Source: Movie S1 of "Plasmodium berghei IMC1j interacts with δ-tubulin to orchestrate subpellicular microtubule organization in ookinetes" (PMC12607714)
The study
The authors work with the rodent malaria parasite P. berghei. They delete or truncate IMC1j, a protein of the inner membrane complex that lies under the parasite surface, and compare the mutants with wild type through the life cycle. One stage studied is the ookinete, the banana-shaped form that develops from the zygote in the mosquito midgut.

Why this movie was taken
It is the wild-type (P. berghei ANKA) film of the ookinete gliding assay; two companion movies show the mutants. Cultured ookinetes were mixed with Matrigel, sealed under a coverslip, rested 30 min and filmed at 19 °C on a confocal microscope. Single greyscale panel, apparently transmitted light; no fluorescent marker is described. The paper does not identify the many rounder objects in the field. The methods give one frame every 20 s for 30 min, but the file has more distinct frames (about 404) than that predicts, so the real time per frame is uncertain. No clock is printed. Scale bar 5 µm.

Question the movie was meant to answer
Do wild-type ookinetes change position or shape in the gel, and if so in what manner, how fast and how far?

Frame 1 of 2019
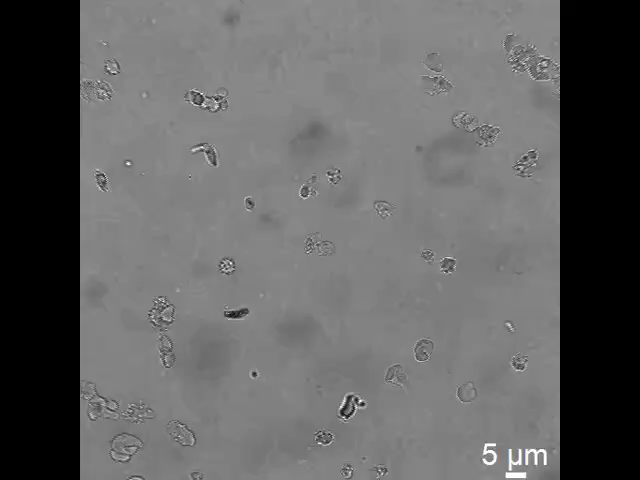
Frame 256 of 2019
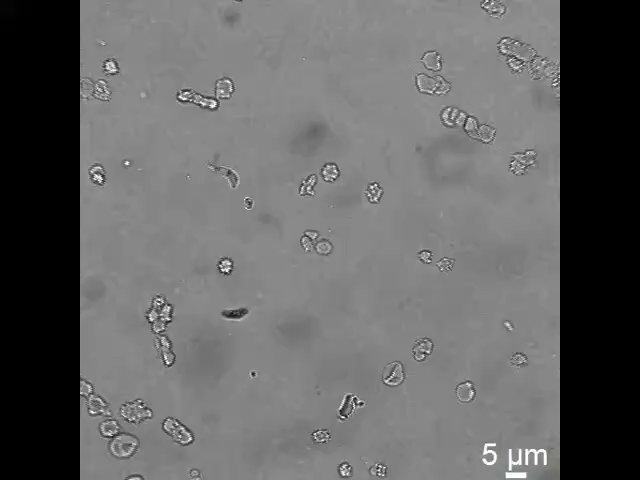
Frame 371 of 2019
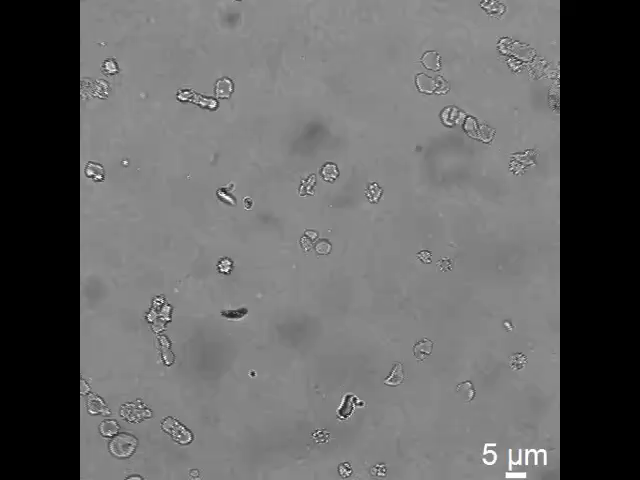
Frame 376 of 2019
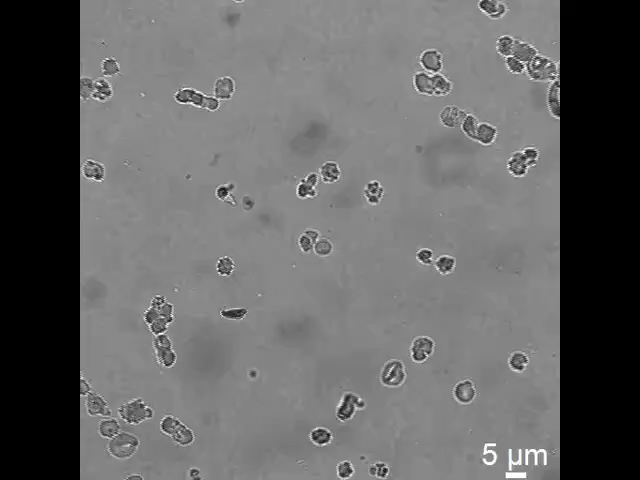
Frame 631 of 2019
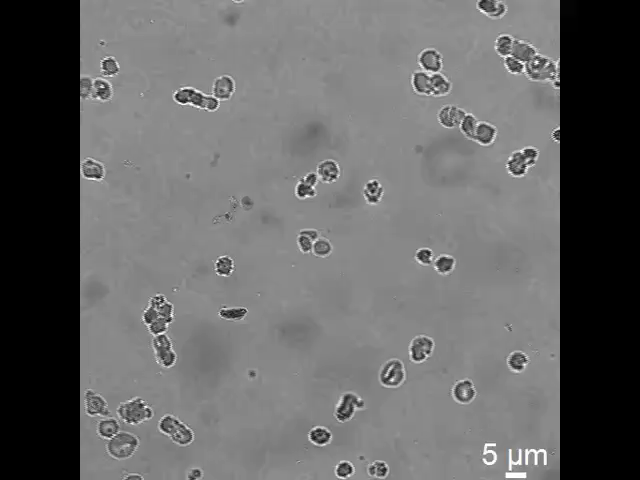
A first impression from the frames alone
The ookinete bends at sites that stay fixed in the gel, and its curve reverses from turn to turn. Seen: the rear arm shortens into a nearly fixed bend while the front lengthens beyond it at about 371 to 461, 922 to 1037, 1351 to 1440 and 1900 to 2016, with curvature reversing around 1096. Refractile or dark spots mark the bend or tip at several of these. Inference: the cell behaves like a flexible rod threaded through a path chosen by its front. Regular alternation favours an intrinsic twist seen in projection, while fixed sites also allow a narrow gel gap or local grip. A body that bends this sharply and straightens again is the property an inner-membrane-complex mutant might alter.

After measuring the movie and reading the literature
Corkscrewing malaria parasite roughly holds its bends
In one filmed malaria parasite gliding through gel, bends in the body stay close to where they formed while the body slides past (6 of 10 moved 1 µm or less), and they mostly alternate left and right, as expected for a flattened view of the corkscrew gliding already known for this stage.

A wild-type ookinete glides down the field of Movie S1, bent almost all the time. The first reader saw each bend stay put in the gel while the cell slides through, with the direction of bending flipping from turn to turn. This is partly borne out, in one cell.

The strictest test came out level. Asked whether each curvature peak later reappears at the same gel point or the same body position, the peaks split 19 to 16, 14 to 13 and 9 to 9 at gaps of 40, 80 and 120 file frames, and many had no later match. A test of the whole rear body does favour the gel: 0.39 against -0.05 at 80 file frames, and 0.20 against -0.24 at 160. Of ten bend sites up to frame 1481, six shifted 1 µm or less and four drifted 1.4 to 2.4 µm, under a linking rule that limits drift. The best, frames 1281 to 1441, moved under 0.2 µm while tip and tail each advanced almost 5 µm. So bends are roughly fixed. Their sign alternated in seven of nine successive pairs, along the whole route. The change of the spots from shining to dark is refocusing: static red cells change with them.

The simplest explanation is a helix seen from the side. A corkscrew-shaped cell screwing forward lies along one curve, and the sides of that curve project as near-stationary bends of alternating sense. Turns are spaced more evenly than shuffled ones (p = 0.015 and 0.033, from hand-picked points). The projected period, 7 µm, is shorter than the published mean pitch of 12.6 µm. Focus hints that the path leaves the plane, but the legs overlap too much to decide.

The three-dimensional shape is untested. A rigid helix also looks straight, S-shaped or hooked by turns, so this film cannot show that the cell bends like a flexible rod. Nor can it test a grip ring or gel gap; fixed constrictions are known in Toxoplasma. The mutants, one cell each and judged by eye, add little: the knockout made one slow turn and the truncation cell showed no sharp alternating bends.

The source paper calls the motion "corkscrew-like" and plots zigzag tracks; Fig S5 has no motility panel. Earlier work established the helical path and twisted shape of this ookinete, and their loss in an IMC1h mutant. What remains is a rough geometric consequence of a known motion.

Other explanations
1. Flexible rod following its front along an arbitrary path. For: sharp turns of 60-110 degrees; shape from nearly straight (1201, 1841) to hairpin (361-401); passage round a red-cell cluster at 1481-1721. Against: a rigid helix of radius 1.8 and pitch 7 µm has a curvature radius near 2.5 µm and would also look hooked, S-shaped or straight (inference). The needed test, 3D midlines, cannot be run on this film. Some flexing on top of a helix about 50%; a flexible rod with no intrinsic twist about 12%.
2. Gel gap or adhesion ring at each bend. For: stationary constrictions in Toxoplasma, and cited there for ookinetes. Against: regular alternation is not expected of random gaps. Needed tests, beads or force maps, cannot be run; body width at the bends was not measured. About 10% as main cause.
3. Artefact of drift, focus or tracing. Focus explains the change of the spots but not one arm growing while the other shrinks at frames 1321-1441 without a bright/dark flip. Tracing was neither blind nor repeated. About 5% for the best sites; higher for the 4 loose ones.

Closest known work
Nearest: PMC4286792 (opened, passages): P. berghei ookinetes in Matrigel follow left-handed helices and the cell has a left-handed twist; IMC1h knockouts lose both. Same organism, gel and motion. Left as new: only that, in one cell, body bends stay roughly fixed in the gel, which follows from the known geometry.
PMC3402405 (opened, passages): 84% of motile wild-type ookinetes glide helically; IMC1h-KO go straighter, with drastic shape changes and lost rigidity. This already links an IMC protein, rigidity and turning.
PMC9839348 (opened, passages): Toxoplasma in 3D passes through a constriction fixed in the matrix; MyoA knockouts move stair-like with sharp bends; it cites earlier reports of stationary constrictions in ookinetes. Constriction rather than bend, other genus.
PMC3906025 (opened, passages): Toxoplasma corkscrew tracks in Matrigel with periodic curvature; nuclear tracks, not body shape.
PMC12607714 (source, opened, passages).

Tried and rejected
Automatic segmentation broke up in defocused stretches and merged with a bead; hand tracing replaced it. A free helix fit ran to a pitch of 217 px and was discarded; an earlier sinusoid fit gave R2 0.58 without a null. The aligned gel-frame correlation and the 3 px version favour the gel by construction; replaced by the symmetric test. Path retracing (1.10 px mean against 2.43 for mirrored shapes) was kept out of the main case because the mirror is a lenient control. My first report said "confirmed" and leaned on focus for a single handedness; the tests in a check do not carry either. Speed was not compared because the frame interval is uncertain.

